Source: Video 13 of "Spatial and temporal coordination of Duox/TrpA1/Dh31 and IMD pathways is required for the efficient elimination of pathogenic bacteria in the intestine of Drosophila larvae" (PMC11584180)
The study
The authors feed third-instar (L3) Drosophila melanogaster larvae food containing fluorescent bacteria, then film the intact, translucent animals to follow the bacteria in the intestine. They compare bacterial species and host mutants, including mutants of the IMD pathway, an innate immune pathway that controls production of antimicrobial peptides.

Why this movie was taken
It belongs to a set on IMD pathway mutants. One L3 larva mutant for PGRP-LE (PGRP-LE112), a receptor for bacterial peptidoglycan, was fed for 1 h with yeast mixed with GFP-producing Erwinia carotovora carotovora (Ecc, an opportunistic Gram-negative bacterium), then moved to a glass slide in a wet chamber without food. Green is the fluorescence channel; the GFP is made by the bacteria. Single panel, whole larva, macroscope, one image every 5 min for 12 h; the red clock at top left reads 0 to about 12 h. No scale bar is visible, and the larva's orientation is not labelled.

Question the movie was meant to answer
In this mutant, where is the bacterial fluorescence in the larva, and do its position and brightness, or the larva's movement, change over 12 h?

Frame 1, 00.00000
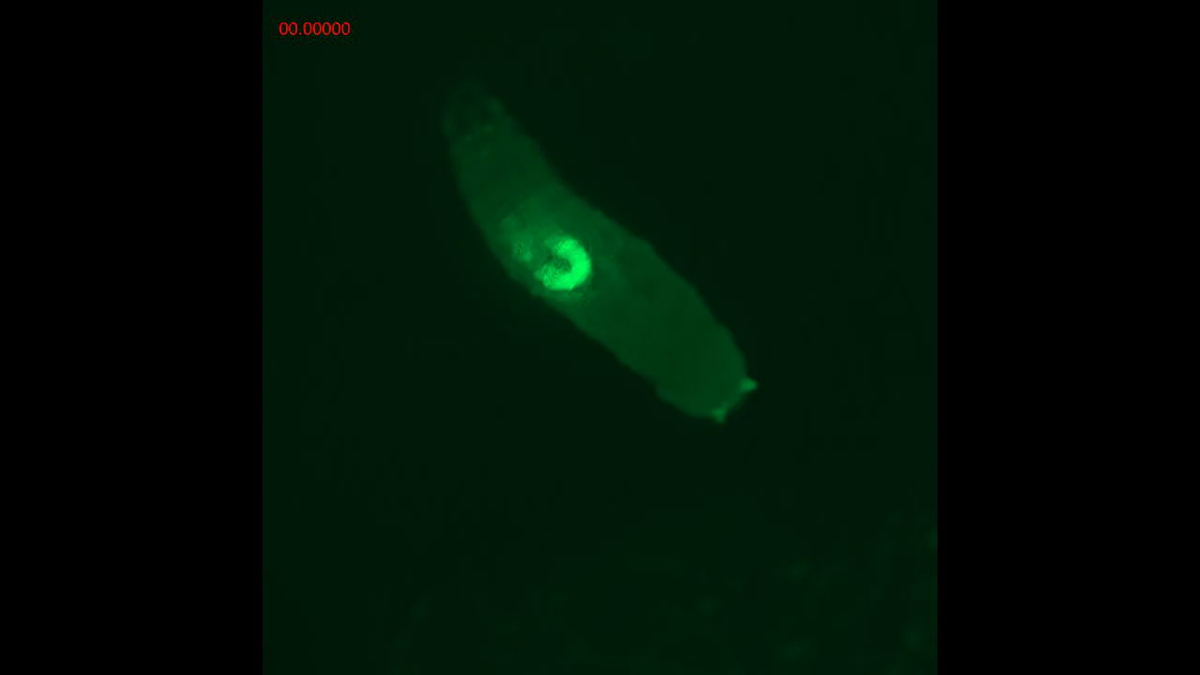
The larva has packed the Ecc it swallowed into a short, sharply bent stretch of gut just ahead of the middle of its body. The bacterial GFP forms a compact U about 40 to 50% of the way from head to tail, with a weaker patch just ahead of it. The paired projections at the opposite end are probably the posterior spiracles, which makes the narrower end the head. In other work, the larval anterior midgut meets the acidic region at a conspicuous U-shaped bend that narrows like a valve (PMC2933646), so the bacteria probably fill the last part of the anterior midgut, up against that junction.

Normally, food travels inside the peritrophic matrix, a chitinous sleeve that keeps microbes off the epithelium, while visceral muscle moves it rearward. Enterocytes are known to sense DAP-type peptidoglycan from Gram-negative bacteria such as Ecc through membrane PGRP-LC and intracellular PGRP-LE, and IMD signalling then switches on antimicrobial peptide genes. This larva lacks PGRP-LE but should keep PGRP-LC; in adult guts, one commensal's induction of the antimicrobial peptide gene DptA needs PGRP-LC but not PGRP-LE (PMC10112789), so its defence may be only partly impaired.

The movie tests whether the bacteria stay confined, move on, die or multiply, and whether the host keeps moving. At time zero, GFP marks a dense bacterial load; the faint, even glow of the body is probably mostly autofluorescence, so it is not evidence of spread. One frame cannot show whether the mass is held there or in transit.

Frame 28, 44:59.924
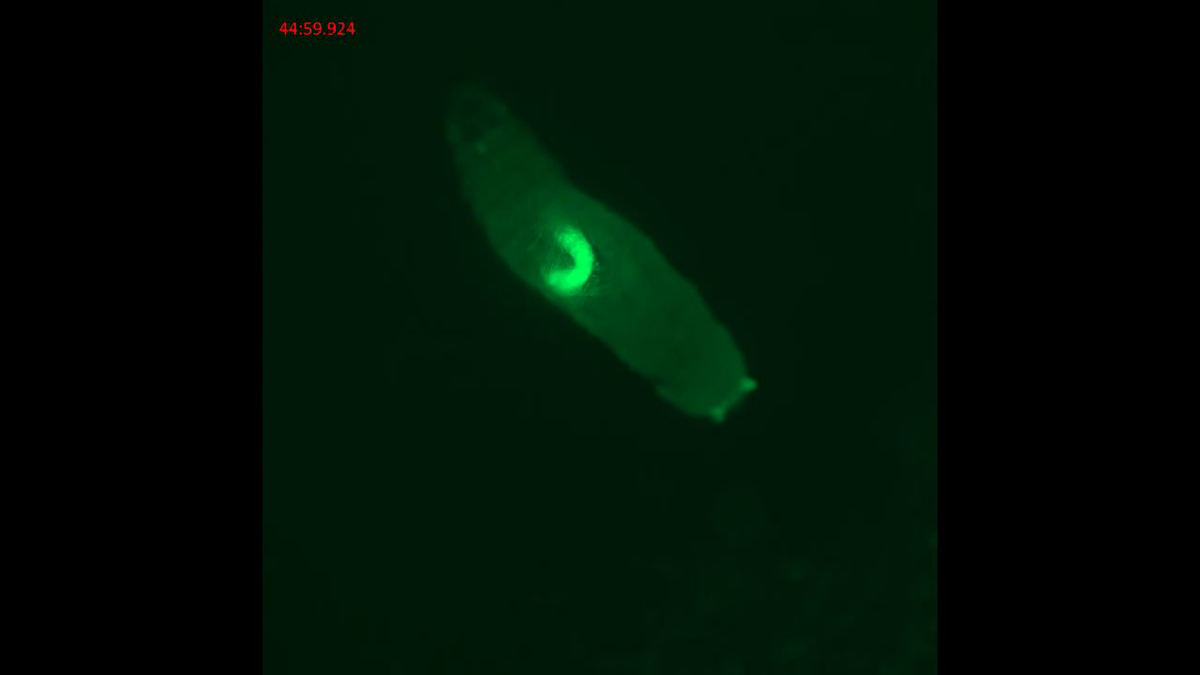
The gut is holding the Ecc in place: after 45 min the GFP mass still sits at the same level of the anterior body, and the posterior half shows no bacterial signal. The midgut did rearrange its contents locally. The weak patch ahead of the mass drew in or faded over about the first 15 min, and by the end the ragged arm of the bend had retracted, leaving a smoother, narrower crescent. Visceral muscle probably squeezed loose material into the main bolus, though rotation of the loop or loss of some bacteria could look similar.

Continued strong GFP argues against massive killing so far, but the protein can outlast its cells and the core may be saturated. Retention could reflect active closure of the gut downstream, or slow transit because no new food pushes from behind.

The larva has not crawled away, and only its head end shifts slightly, so it may be sluggish or restrained by mounting.

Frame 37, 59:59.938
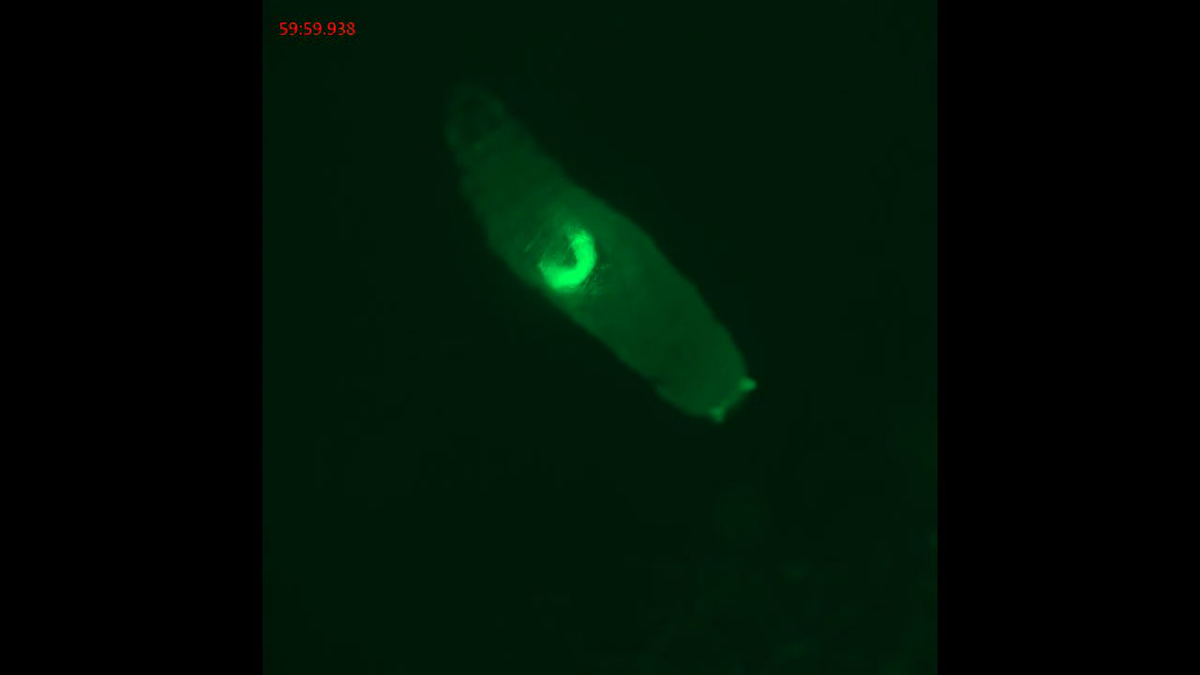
The gut still holds the Ecc in the anterior body at one hour, but it is not inert. The bacterial mass keeps its shape for most of this interval. Then, in the last five minutes, the arm nearer the flank lengthens and hooks forward, so the crescent becomes a more open U. Visceral muscle probably pushed the contents a little way along the lumen or swung the loop. The anterior body wall also looks more folded, so body-wall contraction could have shifted the gut passively.

This reshaping makes the earlier arm retraction look more like reversible movement than bacterial loss. GFP stays about as strong, with no clear sign of killing or growth, and none appears in the posterior half. Contents that shift locally without advancing fit a block downstream, though slow transit without feeding remains possible. The tail end stays fixed, so the larva moves without crawling.

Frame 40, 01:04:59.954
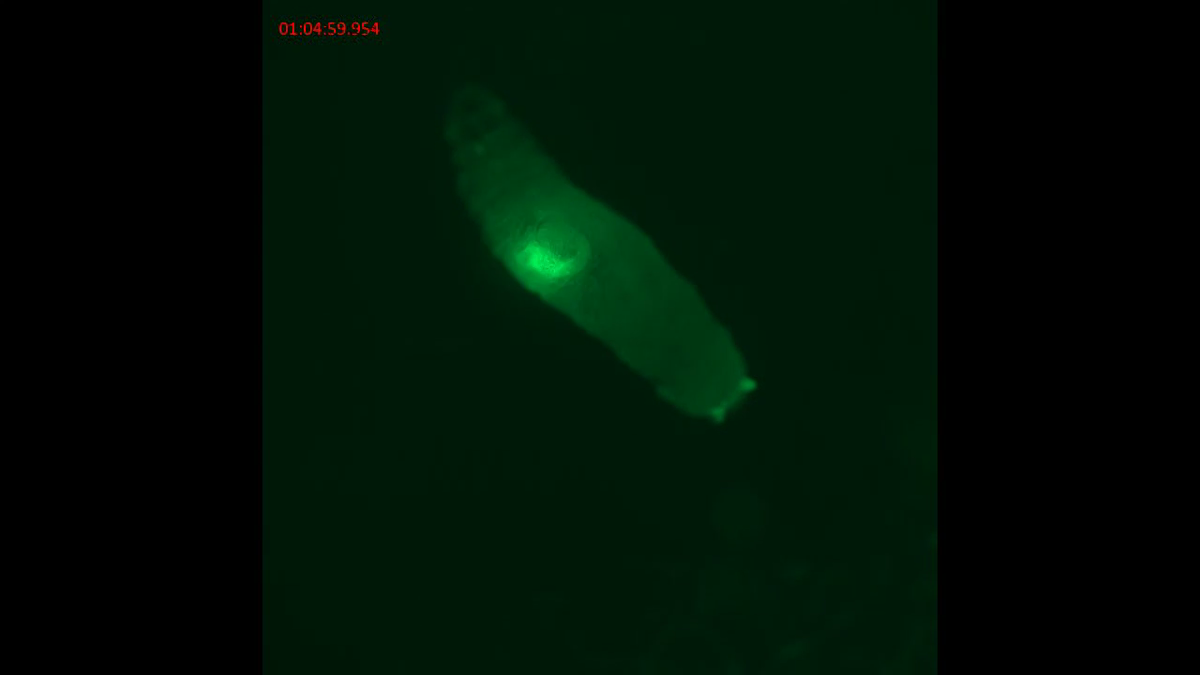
The gut has shifted the Ecc mass again, in the largest rearrangement so far, and the bacteria probably now lie deeper in the body. Within five minutes the sharp U becomes a dimmer, mottled patch, about 5% of body length nearer the head and closer to the flank. The arm toward the midline has almost disappeared, leaving a faint rounded outline that may be the gut loop or overlying tissue.

Head and tail hardly move during the shift, so a contraction or twist of the gut itself explains it better than a contraction of the whole body wall. Muscle strands that tether this junction to the gastric caeca or the body wall in other work (PMC2933646, PMC10822924) could also have pulled on it, though none is visible here. Carrying the loop under fat body would scatter the GFP light, and the grainy texture and the stronger glow in the flank and just ahead of the mass support this. The peak dims, but total GFP does not fall, so the bacteria were redistributed or covered rather than rapidly killed; the saturated core before the shift limits that comparison.

The posterior half stays free of bacterial signal, so the lost arm did not visibly pass rearward. Anterior containment therefore still holds.

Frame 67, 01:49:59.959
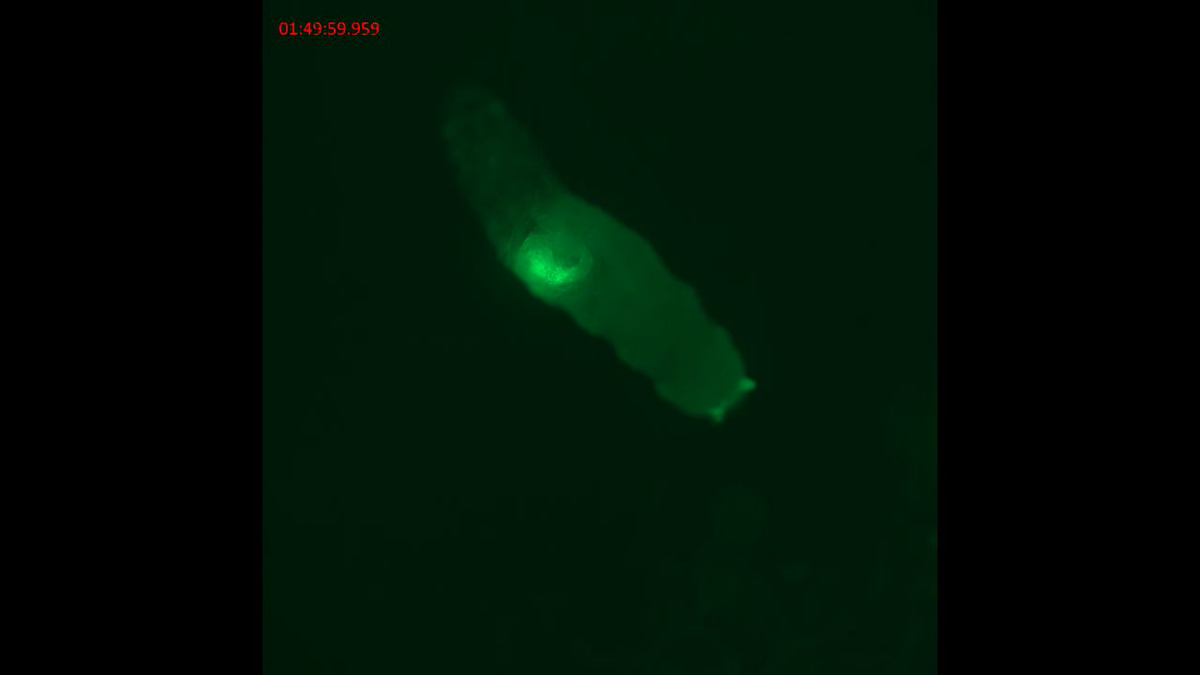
The gut keeps the Ecc in their new position, but their fluorescence now starts to fall. The GFP mass fills in slightly for about 10 minutes, then loses roughly a third of its total signal between about 75 and 110 min, while the brightest part dims more modestly. It remains a mottled crescent along the rear and flank side of the same rounded outline, moving only slightly backward, so the rearrangement at 65 min was a lasting change. No signal appears in the posterior half, so the lost GFP did not visibly pass down the gut. Some bacteria may be lysing, perhaps under the remaining immune response; less light scattered through shrinking tissue, bleaching or quenching could also contribute.

The larva's body changes too. Its head, which had moved in small jumps until nearly an hour, is now still, its trunk becomes scalloped at the segments, and the region ahead of the mass narrows and dims. Sustained body-wall muscle contraction or lost turgor, perhaps from fasting or drying, could explain this; tissue shifting rearward or the head leaving focus could add to the dimming. The mass's small backward shift is probably part of this deformation, not transit. The tail remains in place.

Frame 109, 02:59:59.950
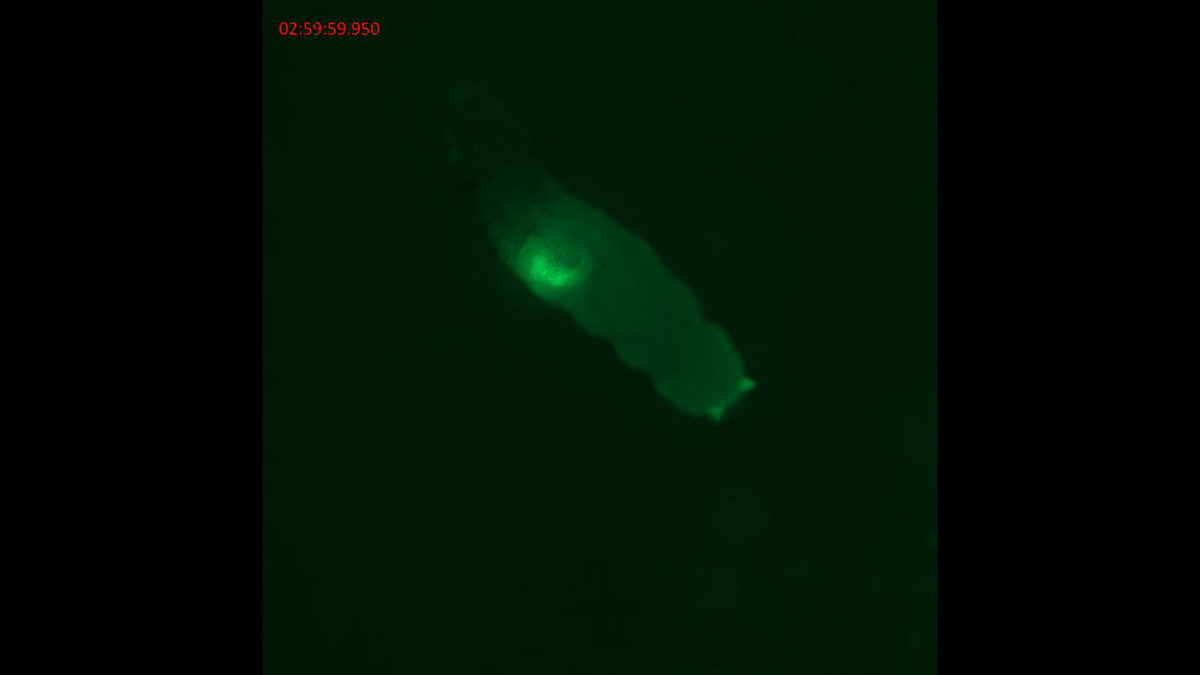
The gut keeps the Ecc confined to the same bend for another 70 minutes while their fluorescence keeps falling, though more slowly, and the larva's front end deteriorates or empties. The mottled GFP crescent loses about another quarter of its total signal and about a tenth of its peak, creeps only slightly rearward and sends no bacterial signal into the posterior half. This rules out obvious growth and fits gradual loss of bacteria in place, but bleaching, quenching or less scattering in the thinning tissue could account for part of it.

The tissue ahead of the mass loses its glow gradually, until only a faint head outline remains, while the trunk keeps most of its signal and its posterior segmental notches deepen. Fat body and other internal tissues have probably drawn back from the anterior cuticle as the larva loses turgor; slow tilting of the head out of focus could contribute.

This gradual, one-way change, without crawling or visible head sweeps, makes sustained muscle contraction less likely than passive collapse. The larva may be paralysed or dying, so continued bacterial retention may no longer require active gut closure: without peristalsis, the contents would also stay put.

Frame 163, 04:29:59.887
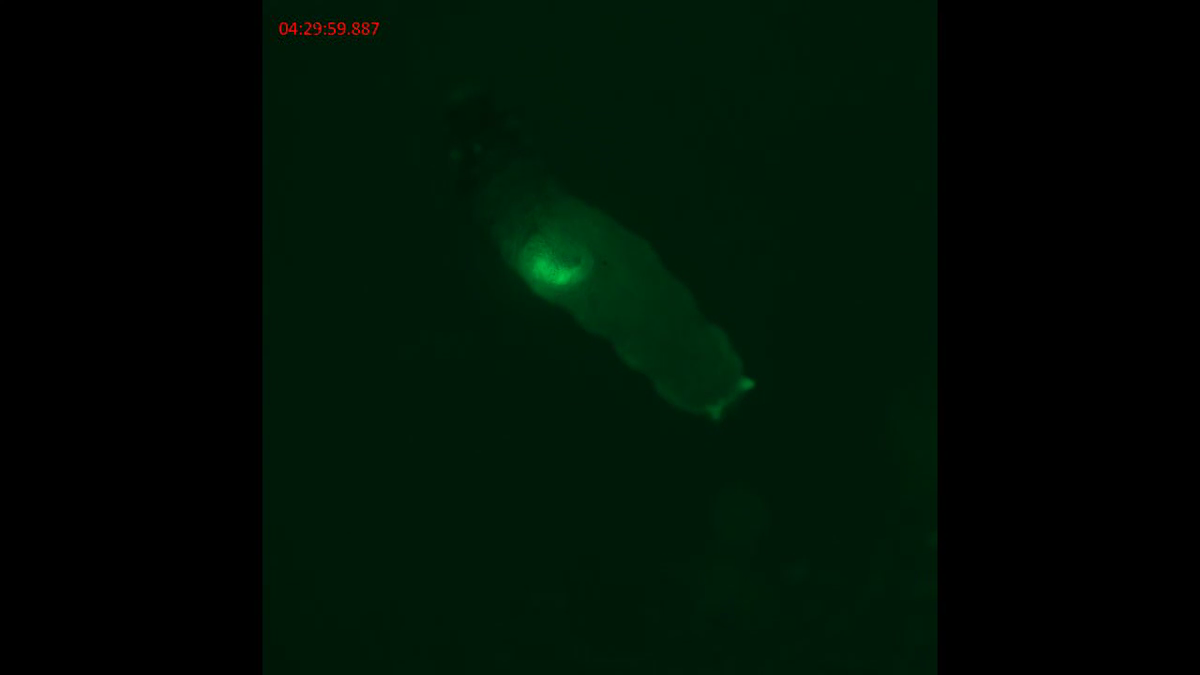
The larva now appears dead or deeply paralysed, and its Ecc lie in a gut that no longer moves. For 90 minutes the GFP crescent stays in the same bend at nearly the same brightness, with only slight smoothing and no bacterial signal in the posterior half. The body outline and tail hardly shift, so this retention says little about active gut closure; the evidence for that must come from the first hour, when the gut still rearranged its contents.

Tissue change now reaches the rear. The posterior trunk dims gradually while its rim and the spiracles stay visible, as if internal tissue were losing autofluorescence or withdrawing from a persistent cuticle. Bleaching could contribute. Parts of the head now look darker than their surroundings, possibly from melanisation or necrosis, though fluorescence alone cannot identify pigment.

Even as host tissue fails, the bacteria show no obvious bloom or spread. Stable GFP could mean surviving but non-growing cells, balanced growth and loss, or protein outlasting dead bacteria.

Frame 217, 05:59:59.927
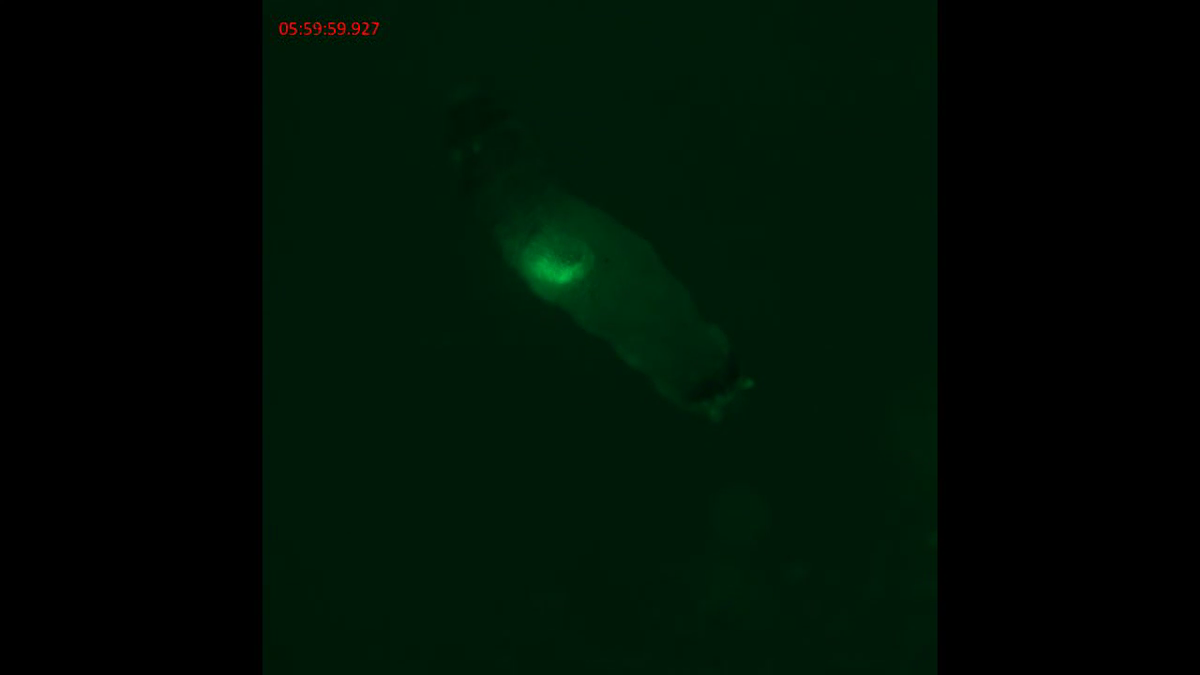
The larva's tissue is now breaking down at the tail as it did at the head, which makes death more likely than reversible paralysis. A dark patch forms just in front of the posterior spiracles by about five hours, then deepens and spreads across the last segment, while the spiracles lose much of their glow but stay in place. The patch ends up darker than the empty surroundings. Loss of autofluorescence alone would not do that in transparent tissue, so something there absorbs or blocks light: probably melanin, although dense, opaque dead tissue shading the glow from behind would look the same.

In insects, phenoloxidase makes melanin after injury, infection or death, and it needs oxygen. Air entering through the spiracles at both ends might explain why darkening starts there rather than around the Ecc, but that is a guess.

The Ecc crescent keeps its place and nearly its brightness, with no bacterial GFP reaching the darkened tail. Visible spread of bacteria therefore does not accompany this decay, though a few escaped cells would go undetected.

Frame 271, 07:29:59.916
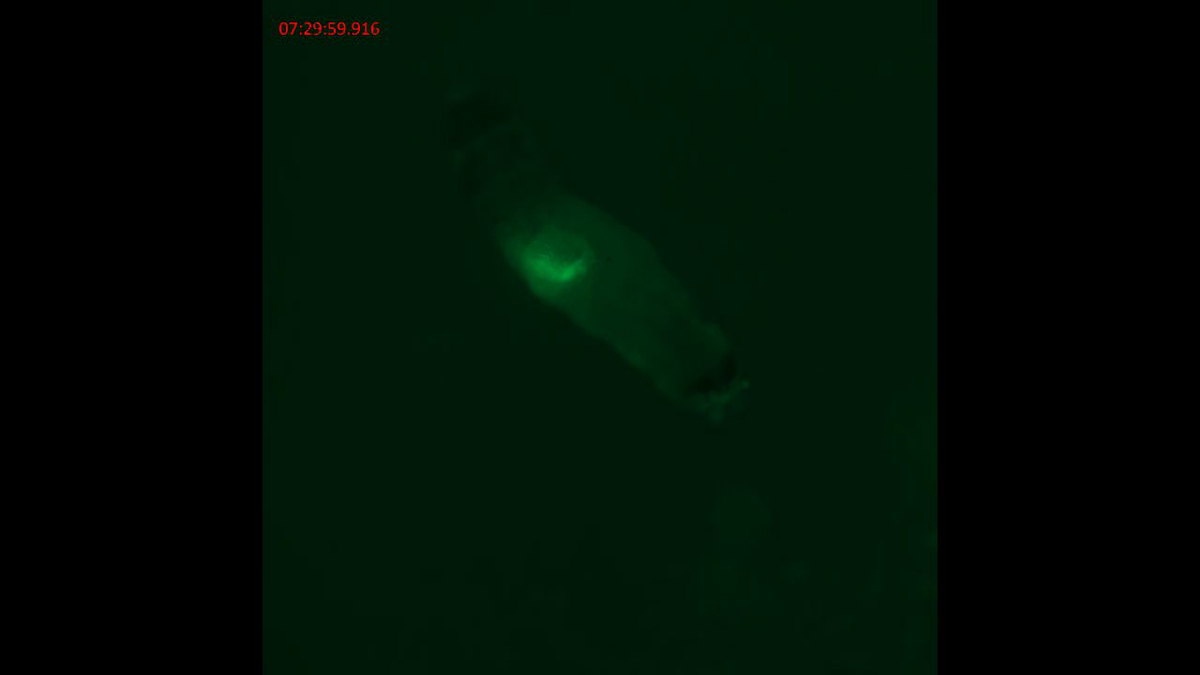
The dead or dying larva keeps breaking down, and its Ecc stay in the same gut bend while their fluorescence drops again. The crescent's peak dims by about a fifth over the 90 minutes and its total by about a seventh, and the dense core gives way to a more even band along the rear of the loop that reaches a little further toward the midline and forward along the flank. The flank tissue beside it stays hazily bright. Such slow, smooth remodelling fits passive settling of the contents, or the gut wall collapsing around them, better than peristalsis. Some bacteria may be lysing, but bleaching or darkening tissue above them could also lower the signal. A bacterial bloom is not visible.

The darkening at head and tail becomes better defined, supporting pigment or opaque dead tissue over simple loss of glow. The flank's segmental notches flatten as the rear trunk dims, probably because the body wall slackens or dries after death. The posterior half still shows no bacterial signal.

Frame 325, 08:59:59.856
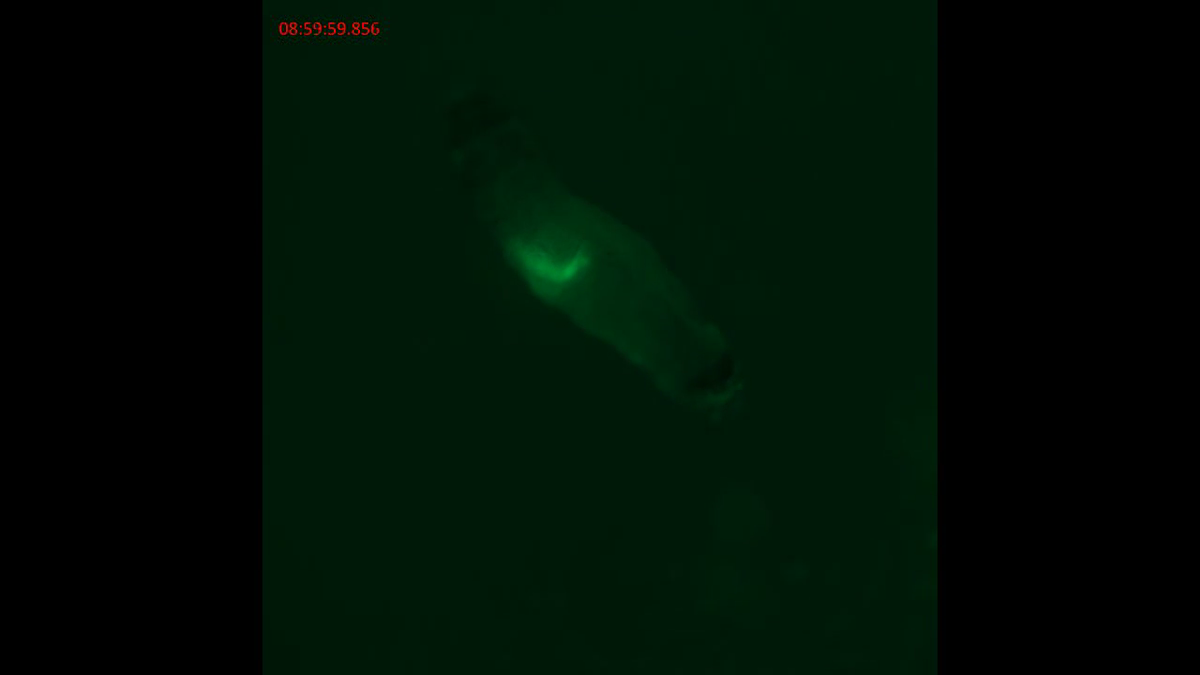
The dead or dying larva's gut still holds the Ecc in the same bend, and the fall in fluorescence has stopped. Over 90 minutes the GFP settles into a continuous, shallow V along the rear edge of the rounded loop, with sharper edges and arms that reach slightly further forward along the flank and toward the midline. The band's peak is unchanged and its total rises only a little, while its thickness stays about the same, so the contents are spreading along the loop or becoming easier to see rather than condensing. Slow collapse of the gut wall or clearing of overlying tissue could do this. Local growth cannot be excluded, but there is no expanding bloom.

The carcass seems to shrink slightly, with the tail and spiracles drawing inward, which supports drying. The dark tail patch persists without spreading much. The posterior half still shows no bacterial signal, so decay has not visibly released the Ecc there.

